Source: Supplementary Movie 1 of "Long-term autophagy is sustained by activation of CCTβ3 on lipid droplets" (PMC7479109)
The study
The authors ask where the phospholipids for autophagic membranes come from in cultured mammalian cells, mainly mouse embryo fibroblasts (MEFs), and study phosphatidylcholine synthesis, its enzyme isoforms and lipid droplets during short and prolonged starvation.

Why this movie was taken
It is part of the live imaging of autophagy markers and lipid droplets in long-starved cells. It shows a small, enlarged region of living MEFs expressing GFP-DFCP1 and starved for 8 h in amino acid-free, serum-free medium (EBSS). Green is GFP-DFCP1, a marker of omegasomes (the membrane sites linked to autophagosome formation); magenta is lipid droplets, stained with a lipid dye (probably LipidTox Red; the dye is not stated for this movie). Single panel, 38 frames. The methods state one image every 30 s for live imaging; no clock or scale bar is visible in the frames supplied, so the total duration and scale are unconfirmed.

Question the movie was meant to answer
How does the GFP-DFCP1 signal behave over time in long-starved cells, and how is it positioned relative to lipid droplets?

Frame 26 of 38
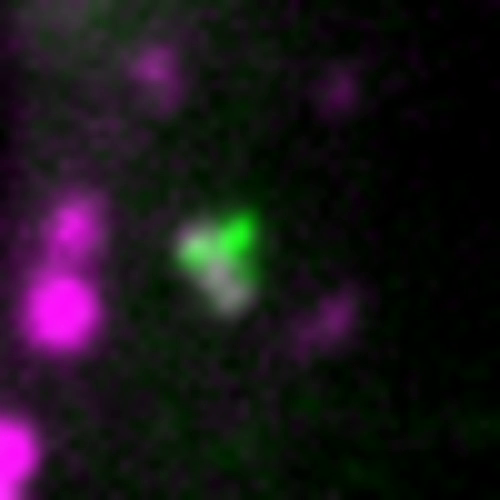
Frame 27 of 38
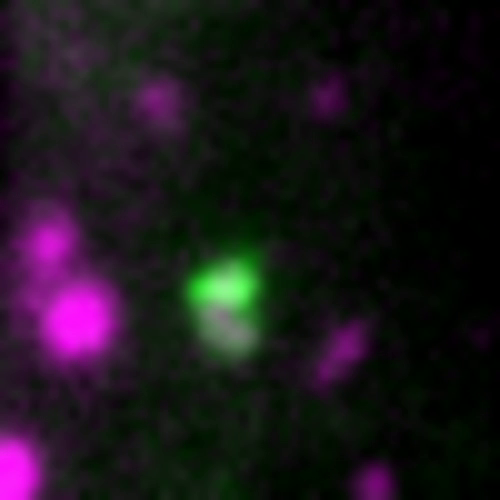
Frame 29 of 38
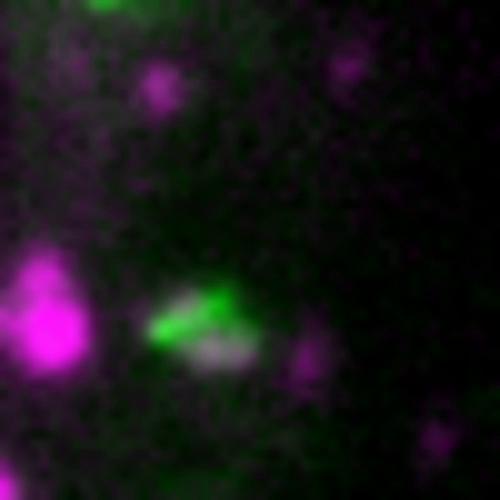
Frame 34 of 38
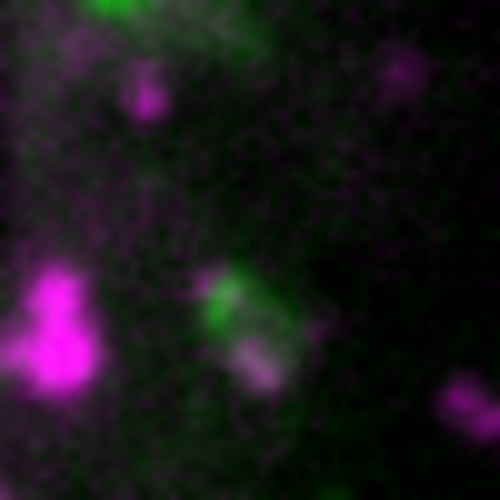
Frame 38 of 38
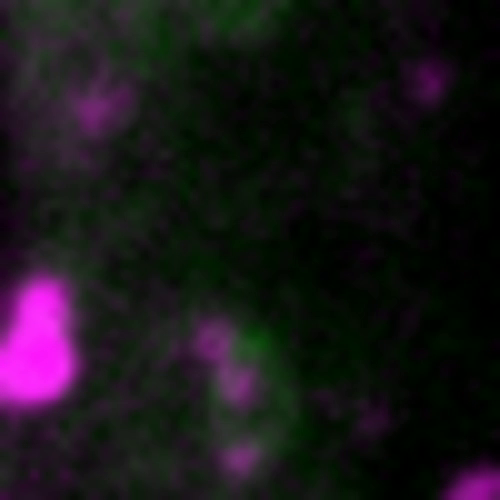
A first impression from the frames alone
The DFCP1 ring widens and lengthens while losing its DFCP1. Seen: the site opens from a band into a broad ring (29-31), then becomes a longer oval whose rim thins to a faint arc by 38. My notes put the loss at about 70% of total DFCP1. Known: omegasomes in starved U2OS cells end by constricting. Inference: DFCP1 release and membrane closure may be uncoupled late in starvation. PI3P could be consumed while the ER-linked membrane keeps expanding, or closure could fail for lack of a phospholipid or closure factor. The structure could also be an ER sheet or a droplet-associated ring that never was a canonical omegasome. Much of the widening at 29-30 is probably rotation, so the lengthening from 31 to 38 is the stronger evidence.

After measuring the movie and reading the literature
A fading autophagy site keeps its faint outline
In the one site that could be followed, in one long-starved mouse cell, a large autophagy-forming structure lost about 70% of its DFCP1 marker without its faint outline clearly shrinking; whether it grew, and whether it closed, cannot be told.

Omegasomes are ER domains rich in PI3P, marked by DFCP1, that hold a growing autophagosome. They usually end by narrowing and vanishing. The first reader saw one that seemed to widen as it faded and suggested that DFCP1 release had come apart from membrane closure. That idea cannot be tested here: there is no LC3, ER or PI3P channel, no z-stack, and only one measurable DFCP1 site in the one DFCP1 movie. None of the four other movies shows DFCP1.

The fading is real in that one site. Summed GFP holds steady through frames 23-27 and then drops about 70% by frame 38, roughly five minutes at 30 s per frame. Median green does not fall. The object's edge stays as sharp as before, unlike a blurred control, so defocus is an unlikely main cause, though one plane cannot rule out axial movement.

The widening is weaker. With a contour at half the object's own median, the long axis rises from 110 px (28) to 148 px (36) and area by about 40%. With a fixed threshold, area is flat and then falls by up to a fifth, while length rises about 7% by frame 36. Much of the increase is one jump between frames 31 and 32, which tilt would give. Artificial dimming explains little at frame 34 but much at 36-38. What survives is that the faint outline does not clearly shrink while DFCP1 leaves.

The site is a bright cap at one pole of a dim, filled oval rather than a uniform ring. This resembles the source paper's drawing for 8-h starved MEFs, a bright DFCP1 ring at the mouth of a weakly labelled pocket carrying LC3 and new phosphatidylcholine (Supp. Fig. 4A; text), and the extruded pocket and ring constriction of Nähse et al.. An ordinary late stage is therefore my leading reading, at about 50%. Constriction of the mouth is not established: cap length falls from 54-69 to 36-44 px, but its width, area and ratio to the body do not, and one early frame (25) has an even shorter cap. Rotation, an abortive site, or release without closure remain possible.

Fig. 6c prints the late fading oval, but the passages read speak only of expansion. What is left as new is one long-lived event, at least about 18 minutes against about 330 s in U2OS, ending its visible record faint but not clearly smaller. It needs replication.

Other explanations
1. DFCP1 release uncoupled from closure, or closure failure (about 12%). For: outline does not clearly shrink as signal falls; cap and body dim together. Against: expansion during loss is threshold-dependent; cap length falls; closure is not imaged. Not excluded.
2. Abortive site that never built an autophagosome (about 15%). For: roughly 25% of omegasomes in Nähse et al. failed to recruit LC3B; fading in place would fit. Against: large, long-lived, structured site. No LC3 channel, so untested.
3. Tilt of a rigid oval explains the 31-to-32 lengthening (about 70% for that step; compatible with the other readings). For: one-frame jump of 30 px, repeated reorientation at 26-33. Against: long axis at or below 118 px throughout 26-31 and at or above 128 px throughout 32-36.
4. Apparent growth from dimming with relative thresholds: true in part, especially 36-38; not enough for frame 34.
5. Exit of the bright part from the focal plane as the main cause of loss (about 15%). Against: unchanged edge width, sharp neighbouring droplets, dim oval still structured. Not excluded.
6. ER sheet or droplet-coat ring (about 8%). Against: grows from a spot beside droplets, ring-like at 17-19; the paper reports droplet-encircling DFCP1 in oleate-fed, not starved, cells.
7. Photobleaching (below 3%).

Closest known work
PMC10329651 (nearest; passages opened; Nähse 2023, U2OS, EBSS). Same: DFCP1 ring, extruded pocket, weakly DFCP1-positive phagophore, then constriction; ATPase mutants stall at about 0.8 µm and release late. Differs: WT lifetime about 330 s (200-450 s) against a site visible at least about 18 min here; WT signal constricts completely, while here the faint outline does not clearly shrink within the movie. What is left as new is that one long event in 8-h starved MEFs.
PMC9562894 (passages opened; HEK293 CLEM): omegasome peaks at about 1 µm with the phagophore open, then shrinks and disappears. Differs: no clear shrinkage here.
PMC6739445 (passages opened): mitophagy; DFCP1 engagement discontinuous, LC3 engulfment smooth. Different trigger.
PMC11555699 (one passage opened): review of omegasome constriction and lipid droplets.
PMC7479109 (source): Supp. Fig. 4A architecture and Fig. 6c stills.
PMC9713711 (abstract only; not opened): yeast, phospholipid imbalance impairs autophagosome completion; no DFCP1.

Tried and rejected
Bleaching (median green stable or rising; the separate non-object green printout was cut off after frame 35). Saturation (negligible). Defocus (blur control does not reproduce edge width or loss). Pure threshold artefact: rejected for frame 34 (104 px predicted, 135 found), accepted in part for 36-38. Blurred-ellipse fit gave unstable cap and rim terms; only axes used, with caution. Dimming controls at frames 36-38 were noisy because the pasted background carried a gradient. A claim that the mouth narrows was downgraded: only cap length falls, not width, area or cap/body ratio, and the cap threshold is relative. In Movie 3 the LC3 mask merges with a neighbouring ring in frames 10-16, so only 17-32 were used. Searches for giant, persistent or dissipating omegasomes found nothing closer. Not runnable: z-stack, LC3, ER and PI3P tests; short-starvation DFCP1 comparison.

